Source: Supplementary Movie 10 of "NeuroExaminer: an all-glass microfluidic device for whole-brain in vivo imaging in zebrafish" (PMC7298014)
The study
The authors build a glass microfluidic chip that holds a living zebrafish larva without agarose, and test whether brain activity can be imaged in it by light-sheet microscopy.

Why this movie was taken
It belongs to a test of faster imaging (about 1.1 Hz), limited to five optical planes 10 µm apart in the dorsal brain. It shows one plane (z-plane 2, 10 µm) of a 6 days post fertilization Tg(elavl3:H2B-GCaMP6s); crystal larva, apparently the one in the closed chip in Movie 9. Neurons carry a nuclear calcium sensor (grey, brighter when calcium rises). The larva was briefly treated with mivacurium chloride before loading; no chemical stimulus is described. Arrows mark one analysed cell each in the optic tectum (magenta), cerebellum (orange) and hind brain (yellow); the inset at upper right enlarges these cells, circled in the same colours. 115 frames, about 0.9 s apart; the clock runs from 0 to 102.46 s. Scale bars 100 µm (main) and 10 µm (inset).

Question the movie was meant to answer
At this faster rate, can single neurons be followed, and how does their calcium signal behave over time in the three marked regions?

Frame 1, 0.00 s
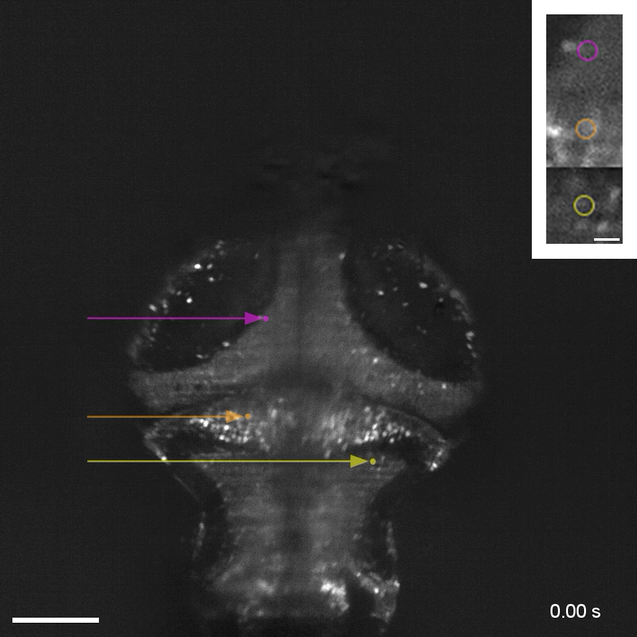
The brain of this larva is unanaesthetised, and its neurons report their own firing. When a neuron spikes, voltage-gated channels admit calcium, which spreads into the nucleus and brightens the H2B-anchored GCaMP6s. In other work this nuclear signal rises and decays over seconds, so sampling every 0.9 s should catch bursts but not single spikes. Mivacurium blocks acetylcholine receptors at the muscle, which limits movement while central circuits can keep working. With no stimulus described, the recording probes ongoing activity.

Because the sensor marks nuclei, the tissue maps itself. The optic tectum's densely packed periventricular neurons form the grey wedge along the midline, while its neuropil, made of axons and dendrites, stays dark on both sides, dotted with sparse bright cells, many along the outer rim. Behind it, the cerebellum carries bands of bright nuclei, probably granule cells, and the hindbrain continues toward the spinal cord.

At 0 s the three marked neurons, including the tectal one at the wedge's border with neuropil, are no brighter than their surroundings, consistent with low calcium. Many cerebellar cells and a caudal hindbrain cluster are bright, but one frame cannot separate recent firing from stronger sensor expression or high resting calcium; only change over time can.

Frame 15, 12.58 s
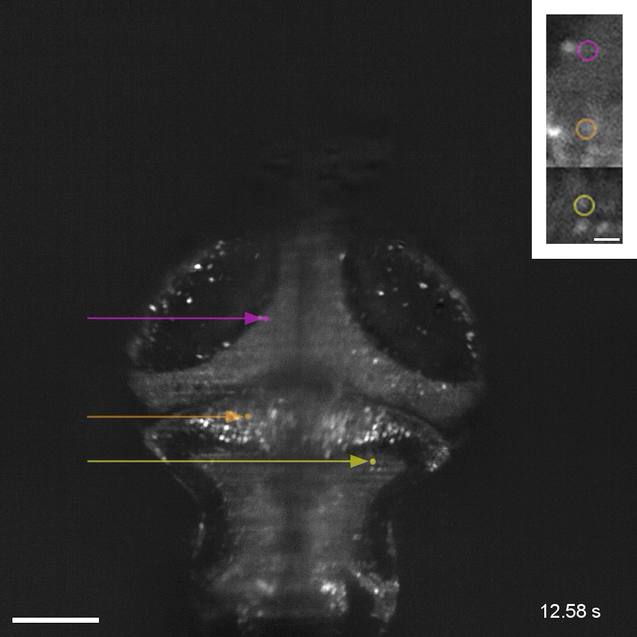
Most of this brain stays at a steady calcium level for these 12.6 s, while small groups of hindbrain neurons change on their own. Just caudal to the marked hindbrain cell lie two neighbouring nuclei: the more lateral one is already raised at 0 s, the other brightens from about 5 s, and both are distinct at 12 s. Another lateral neighbour, bright at the start, has faded. Nuclei this close changing in opposite directions argue against a shift in focus or illumination. They probably reflect individual firing histories, with calcium building up during a burst in some cells and being pumped out in another. The bright caudal hindbrain cluster also dims slowly. What drives these changes cannot be read from this plane.

The marked tectal and cerebellar neurons stay flat; the marked hindbrain nucleus is slightly raised from about 4 s, too weakly for a clear transient. The bright cerebellar cells barely change, although nuclear GCaMP6s should fade noticeably over this time after a single burst. High resting calcium, strong sensor expression or sustained firing therefore fits them better than recent brief activity. The tissue holds its position, so single nuclei can be followed.

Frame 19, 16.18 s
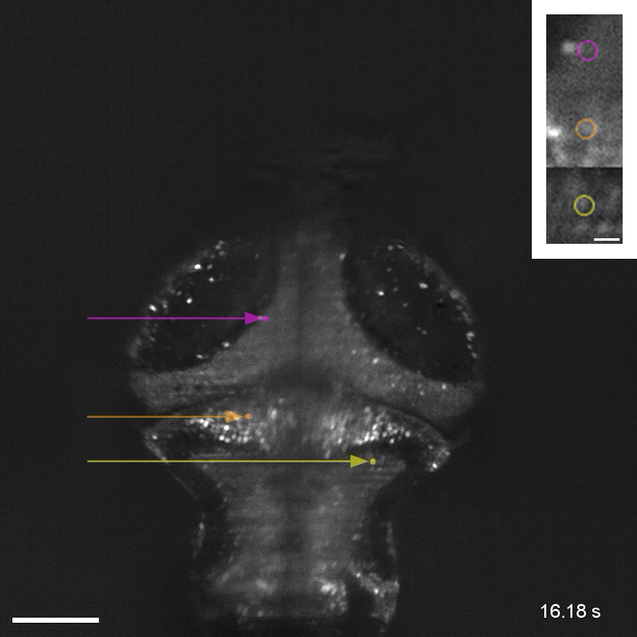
The hindbrain neurons that had become active are now returning toward rest. The pair just caudal to the marked hindbrain cell, still distinct near 12–13 s, dims by about 14.4 s and is only faintly visible at 16.18 s. The likely sequence is that firing slowed or stopped, pumps cleared the calcium, and GCaMP6s released its bound calcium. Because nuclear calcium and this slow sensor both lag behind spiking, the fade outlasts the burst and does not mark its exact end. The two cells rose at different times but fall together; common input could explain that, but two cells cannot show it. The lateral neighbour that had faded begins to brighten again, so this patch keeps changing cell by cell.

The caudal hindbrain cluster dims further, while nuclei in the cerebellum, more clearly in the half opposite the marked cerebellar cell, begin a slight rise. The bright cells beside the marked tectal and cerebellar neurons hold steady, arguing against bleaching or a general loss of light. The three marked neurons still show no clear transient.

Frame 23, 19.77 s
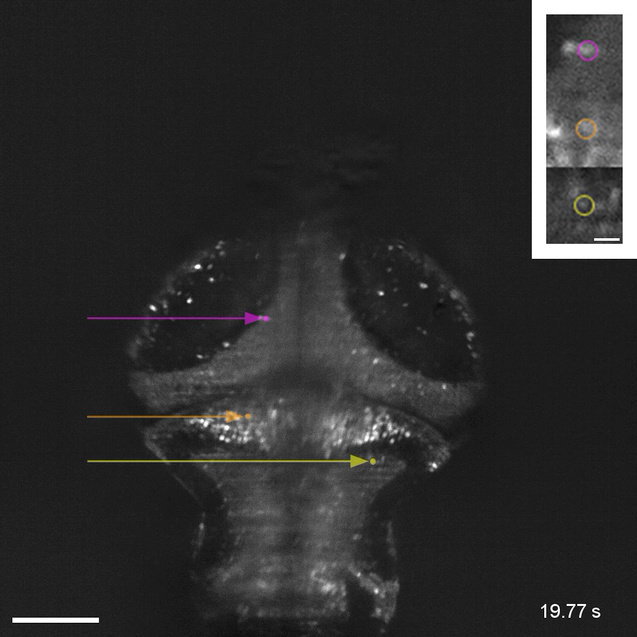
The marked tectal and cerebellar neurons have begun to fire together. The tectal nucleus matches the surrounding tissue until about 17 s, starts to brighten near 18 s and stands out at 19.77 s. The bright cell right beside it does not brighten, so a shared shift in light or focus is unlikely. The marked cerebellar nucleus starts up at about the same time, more weakly, and many other cerebellar nuclei on both sides rise with it, as does tissue near the midline of the caudal hindbrain. Probably bursts of spikes opened calcium channels and calcium is now reaching the nuclei; because that step and GCaMP6s binding are slow, firing likely began slightly earlier. In other work, larval tectal neurons fire spontaneously in local assemblies (PMC6021757), but here the visible partners lie mostly outside the tectum, which suggests a drive shared across regions. A response to the light sheet cannot be excluded.

The marked hindbrain neuron loses its slight early elevation, and the pair caudal to it has faded further. The lateral caudal hindbrain cluster also dims, opposite to the midline beside it; that region moves a little, so tissue shift could contribute there.

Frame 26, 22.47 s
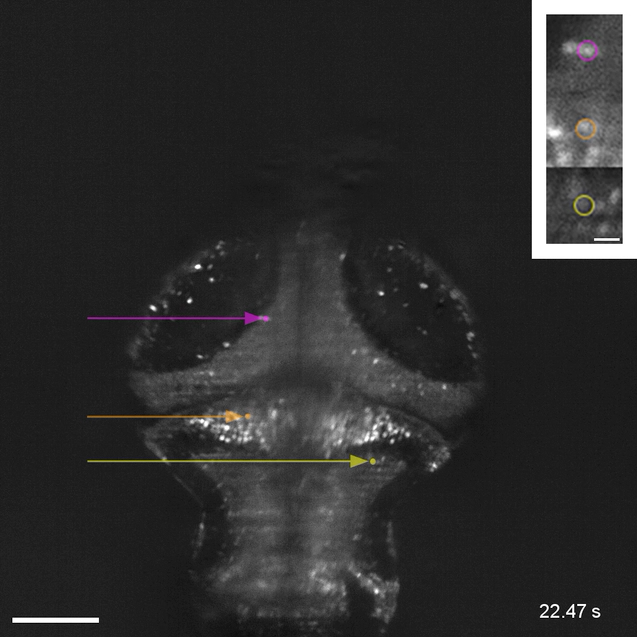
The marked tectal neuron reaches the top of its calcium rise. Its nucleus, distinct at 19.77 s, climbs by about a further third to peak around 21.6–22.5 s, so the climb took some four seconds. Either firing continues, or calcium and slow GCaMP6s are outlasting a finished burst; the signal alone cannot separate these.

The marked cerebellar neuron is now in a clear transient too, having roughly doubled its contrast with nearby tissue since about 17 s. Most cerebellar nuclei on both sides rise with it, together with the midline of the caudal hindbrain, so its activity belongs to a widespread event rather than to one cell. The cells in the tectal neuropil and the brightest cerebellar nuclei hold nearly steady, which a change in light or a shift of focus should not allow. Common input to cerebellum and hindbrain is likely, but its source is not visible. In the tectum, few nuclei besides the marked one follow this event.

The marked hindbrain neuron stays near baseline. Its lateral neighbour, which had faded earlier, has become bright again, while the lateral caudal hindbrain cluster keeps dimming.

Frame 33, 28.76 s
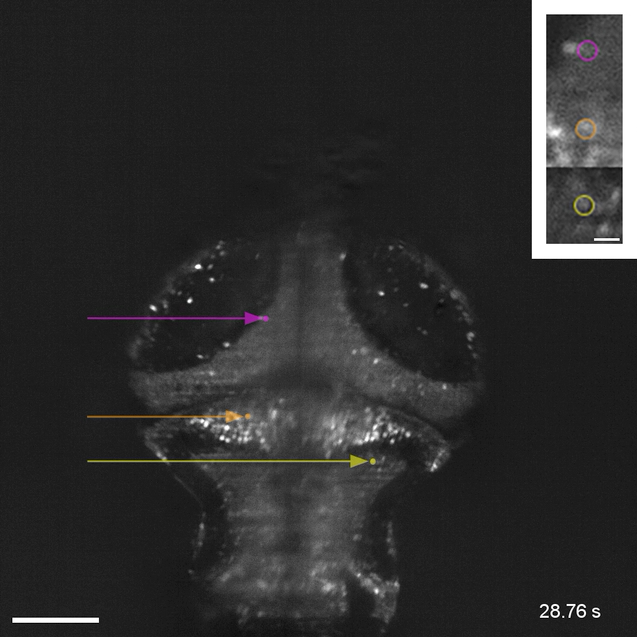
The marked tectal neuron is returning to rest, so its calcium rise was one discrete transient. Its nucleus is still bright at 22.47 s, has lost half its signal by about 25 s, and by 27–29 s nearly matches the surrounding tissue. Rising in about four seconds and falling to near rest over five or six, it fits a burst that ended near the peak, followed by calcium extrusion and slow release from GCaMP6s. Continued firing, left open earlier, now looks unlikely. The bright cell beside it stays steady, so its own signal does not depend on that burst.

The marked cerebellar neuron instead holds a plateau from about 22 to 27 s and only then starts to dim. The two cells rose together but fall apart, so a shared drive probably ends at different times in each, or calcium is cleared more slowly in the cerebellar cell. The surrounding cerebellar nuclei also begin to dim.

In the opposite tectal half, a nucleus next to one of the bright cells brightens from about 24–25 s, on its own schedule. The marked hindbrain nucleus is slightly brighter by 28.76 s, possibly early activity.

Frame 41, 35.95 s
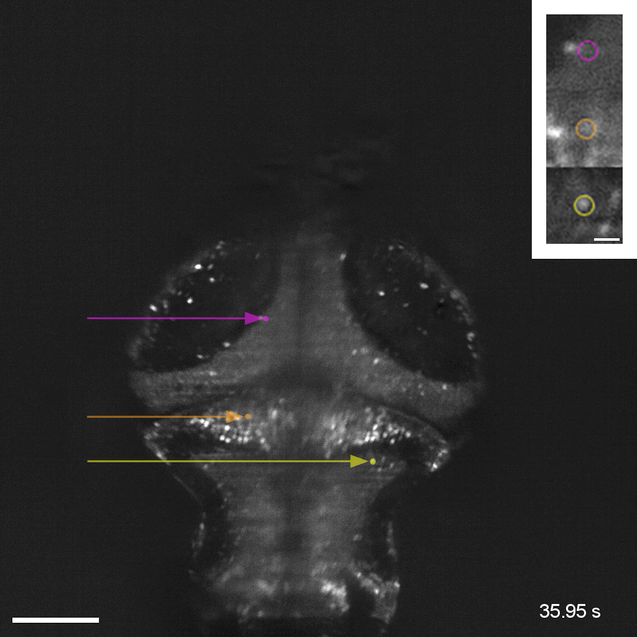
The marked hindbrain neuron has now entered a clear calcium transient. Its nucleus, faintly above background at 28.76 s, stays near that level until about 30 s, brightens from about 31 s and fills its circle by 35.95 s. The weak signal in the last note may have been early activity, but the main rise comes later. A burst of spikes probably drives it, with nuclear calcium lagging the firing. Of the pair just caudal to it, the lateral nucleus brightens modestly over the same seconds and the other hardly changes, so some local input may be shared without locking the group together.

On the same side, the lateral caudal hindbrain cluster recovers strongly from about 28 s. At the lateral cerebellar edge on the other side, a few separate nuclei also light up. These cells rise while the cerebellar event dies away, so the brain seems to shift activity from one set of neurons to another; slight movement may contribute in the caudal hindbrain.

The marked cerebellar neuron has been fading since about 28 s and is now close to rest, completing its transient. The marked tectal neuron remains at rest.

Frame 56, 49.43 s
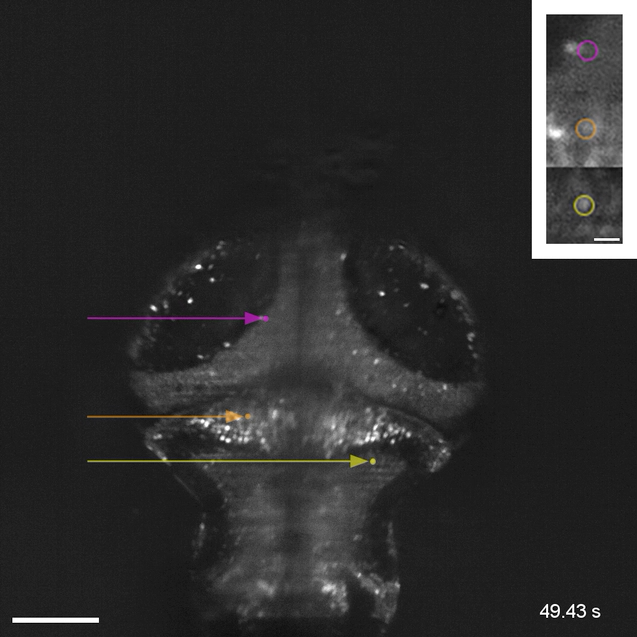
The marked hindbrain neuron sustains its activity and has only partly recovered. Its nucleus goes on brightening after 35.95 s to a peak near 42 s, drops by about a third by 47 s and is still well above background at 49.43 s. A climb of some eleven seconds followed by a partial decline suggests a long burst or repeated spiking that kept refilling the nucleus, far more prolonged than the tectal cell's event, though slower calcium clearance in this cell would look similar.

The lateral nucleus of the pair just caudal to it was also raised at 35.95 s and has since faded, so the overlap was brief. At the lateral cerebellar edges, individual nuclei become active: one flares on the side of the marked cerebellar cell around 47 s, and the opposite edge brightens toward 50 s. Their neighbours do not all change with them, so these look like single-cell events rather than a focus shift. The caudal hindbrain cluster fades slowly from its high near 38 s.

In the opposite tectal half, one small caudal nucleus fades while others become clearer, again staggered. The marked tectal and cerebellar neurons stay at baseline, as the bright medial cerebellar nuclei hold steady.

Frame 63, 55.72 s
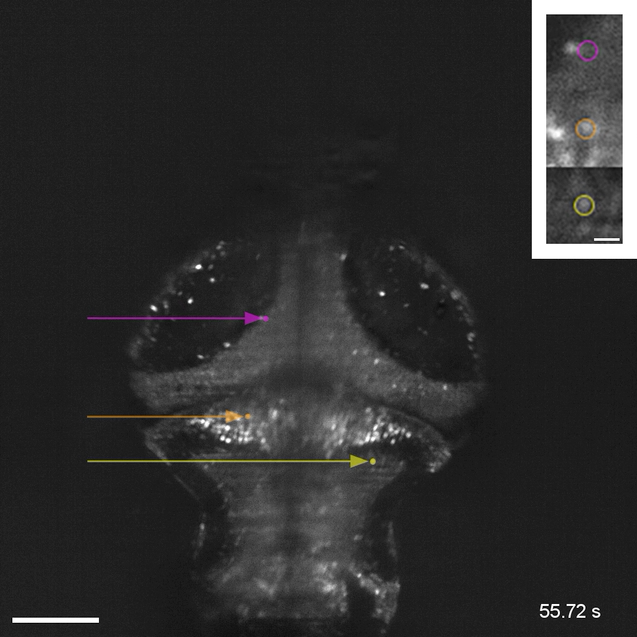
The marked cerebellar neuron begins its second calcium rise. Its nucleus barely differs from its surroundings at 49.43 s, becomes clearer around 54 s and stands out modestly within its circle at 55.72 s. Nearby cerebellar nuclei on both sides brighten with it, and so does the midline of the caudal hindbrain, as they did at about 18 s. The same population is therefore probably being recruited again, by input or mutual excitation that this plane does not show, and the brightest nuclei change so little that tissue moving through the plane is a weaker account.

The marked hindbrain neuron fades only slowly and is still clearly raised, the long tail of its transient. The marked tectal neuron stays at rest so far. In the opposite tectal half, small caudal nuclei dim and persist separately, which fits individual calcium decay.

The lateral cerebellar edges on both sides and the lateral caudal hindbrain cluster dim as this rise begins, again opposite to the medial cerebellum. Since single nuclei at the edge had just lit up and faded separately, falling activity is likely there; in the caudal hindbrain a slight shift may add to it.

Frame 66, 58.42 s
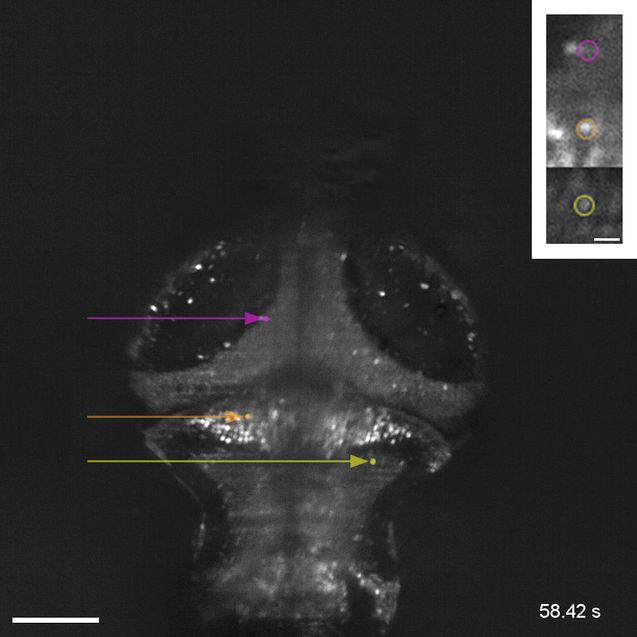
The marked cerebellar neuron is now in a strong calcium transient. Its nucleus, modestly raised at 55.72 s, brightens further over the next two frames and stands out sharply at 58.42 s, already well above the peak it reached in its first event. The bright nucleus beside it is nearly steady, which argues against tissue moving through the plane, while nuclei just caudal to it and many others in both cerebellar halves brighten as well. This cell is thus a strong participant in a shared event rather than firing alone.

The climb, dating from about 54 s, has lasted some four seconds, as in the tectal cell's first transient. Probably several spikes or a prolonged burst kept adding calcium faster than pumps removed it, though slower entry into the nucleus would look similar. If the cell is a granule neuron, mossy-fibre input could drive it and its neighbours together, but neither is shown here.

The marked tectal neuron is just starting to brighten again, still weakly. The hindbrain neuron continues its slow fade and remains above background.

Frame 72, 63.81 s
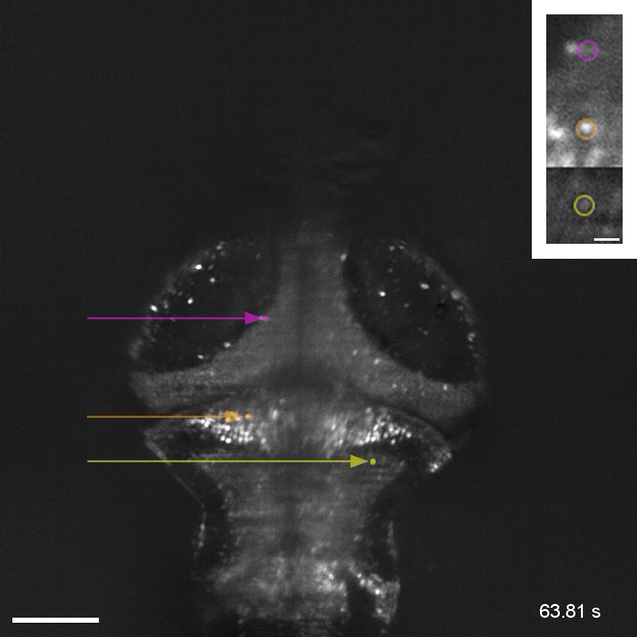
The marked cerebellar and tectal neurons are active together for a second time. The tectal nucleus brightens from about 58 s and is highest near 62 s, reaching about a third of its first transient and already declining at 63.81 s; the bright cell beside it barely changes. The cerebellar nucleus holds its calcium high, creeping up to a peak near 62 s. The pairing seen at 18–22 s has thus returned about 40 s later, which makes chance a weaker explanation and a drive shared across regions a better one.

The tectal cell's signal is brief again, so sensor lag alone is a weak explanation for the cerebellar plateau if GCaMP6s behaves similarly in both. Continued spiking, with calcium entry roughly balancing extrusion, probably sustains it, although slower clearance in this cell remains possible.

Cerebellar nuclei on both sides stay raised, and many nuclei near the midline of the caudal hindbrain are at their brightest around 64 s. The tissue there shifts slightly, which may add to the change but hardly explains the simultaneous cerebellar and tectal rise. The marked hindbrain neuron, by contrast, loses much of the long tail of its transient.

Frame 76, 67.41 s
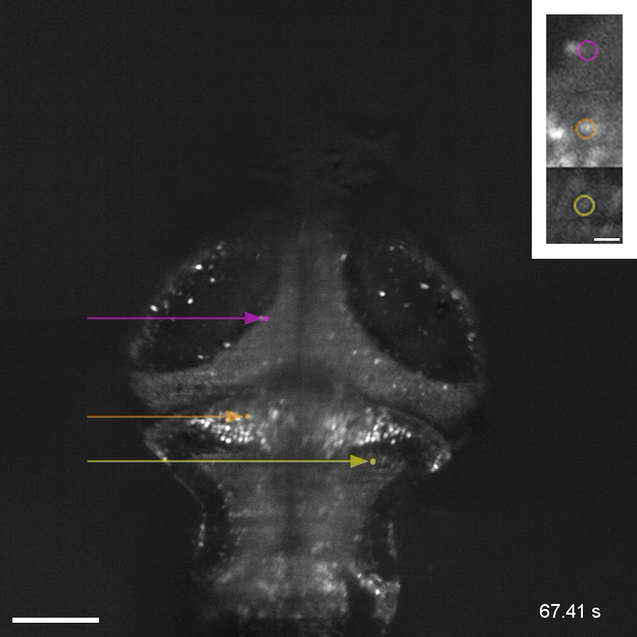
The shared event is ending, and the marked cerebellar neuron is leaving its plateau. Its nucleus, still bright at 63.81 s, fades over the following frames and by 67.41 s is clearly dimmer, though still above its surroundings. The brightest nucleus beside it holds steady, so this is no loss of light, while the wider cerebellar population begins to dim with it. Firing has probably slowed or stopped, letting extrusion outpace calcium entry. Losing a good part of its signal within about four seconds, after holding it for at least five, makes slow clearance a weaker account of the plateau and favours sustained spiking, though sensor saturation could also flatten a peak.

The marked tectal neuron returns to rest over the same seconds, so the two cells again rise together and the tectal one ends first. The many small nuclei that had brightened near the midline of the caudal hindbrain start to fade, while the lateral caudal cluster begins to recover. This exchange between neighbouring groups again accompanies the end of the cerebellar event, although slight movement may sharpen it. The marked hindbrain neuron reaches baseline, completing its long tail.

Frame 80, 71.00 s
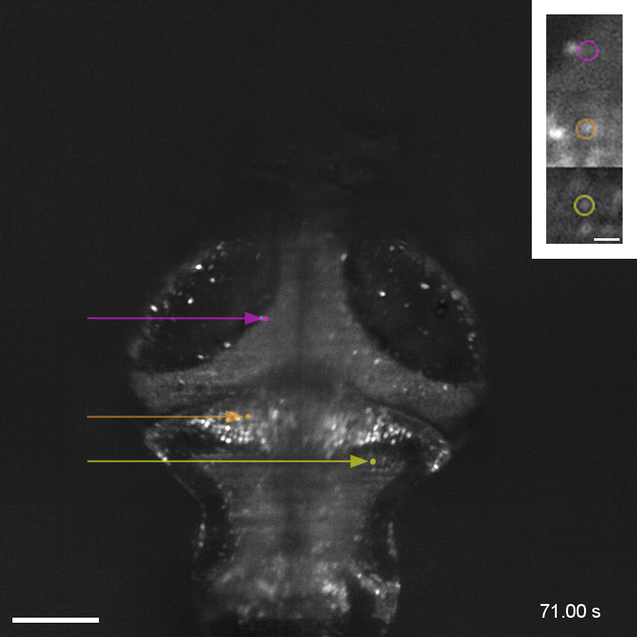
The marked cerebellar neuron continues toward rest. Its nucleus fades further after 67.41 s and by 71.00 s is only a faint spot, so most of its calcium signal has decayed within about seven seconds of the plateau. This fits extrusion and slow GCaMP6s release after firing slowed. The brightest nucleus beside it holds steady, but nuclei just caudal to it and others across the cerebellum also dim, as expected if a shared drive has ended.

In the hindbrain, a nucleus just caudal to the marked cell becomes visible at about 70 s and persists at 71.00 s. It lies where the early active pair was, so it may be one of those cells firing again, which would suggest intermittent bursting. The lateral caudal hindbrain cluster brightens at the same time, as it did after the first cerebellar event, while the midline beside it dims. The marked hindbrain nucleus looks at most slightly brighter, still near noise. The marked tectal neuron stays at rest.

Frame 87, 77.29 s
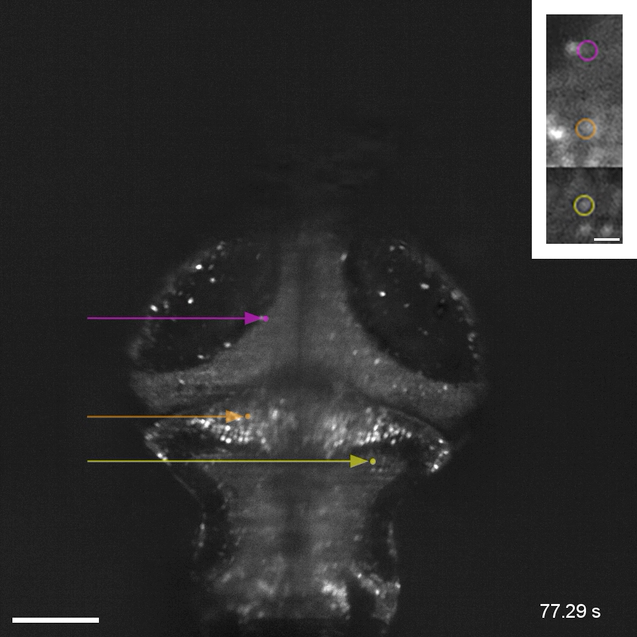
Between cerebellar events, a different set of neurons becomes active. Just caudal to the marked hindbrain cell, the nucleus visible at 71.00 s is joined by a second by about 75.5 s, and at 77.29 s two lie close together where the early pair was. Both sites had shown weaker rises in between, so these cells probably burst intermittently rather than at one fixed interval. Shared input or mutual excitation could recruit them together. The bright cerebellar nuclei nearby keep their pattern, which argues against a focus shift.

Single nuclei at both lateral cerebellar edges also light up, and the lateral caudal hindbrain cluster reaches its brightest for this cycle, while its midline neighbours dim. The same exchange followed the first cerebellar event. It may mean that these groups are active when the medial cerebellum is quiet, perhaps through inhibition, though slight movement of the caudal tissue could contribute.

The marked hindbrain nucleus shows a small rise near 76 s, perhaps weak co-activity, but no large transient. The marked cerebellar neuron continues to fade slowly as a faint spot, and the tectal neuron remains at rest.

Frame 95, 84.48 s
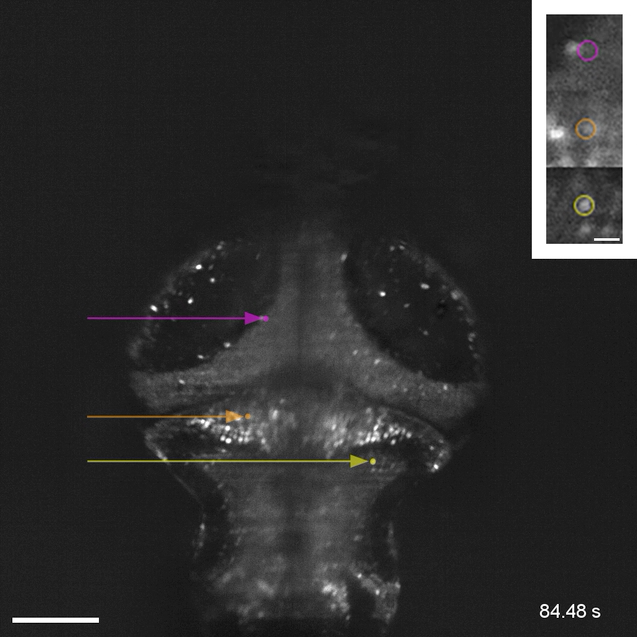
The marked hindbrain neuron has fired again, its second clear transient of the recording. Its nucleus stays modestly above background until about 81 s, then brightens steeply and stands out at 84.48 s. Its first main rise began near 31 s, so this cell probably fires in separate bouts, although two events cannot establish a rhythm. Both fall while the marked tectal and cerebellar neurons are quiet. A new burst letting calcium in faster than pumps remove it is the likely cause.

Of the pair just caudal to it, the lateral nucleus dims over the same interval while the other holds or brightens slightly, and a further lateral nucleus becomes clearer. These opposite changes argue against a focus shift. Partial shared input is possible, but in the earlier bout it was the lateral cell of the pair that rose with the marked one, so the partners are not fixed.

The lateral cerebellar edges and the lateral caudal hindbrain cluster dim from their recent high, consistent with falling activity. The marked cerebellar neuron remains a faint spot and the tectal neuron stays at rest.

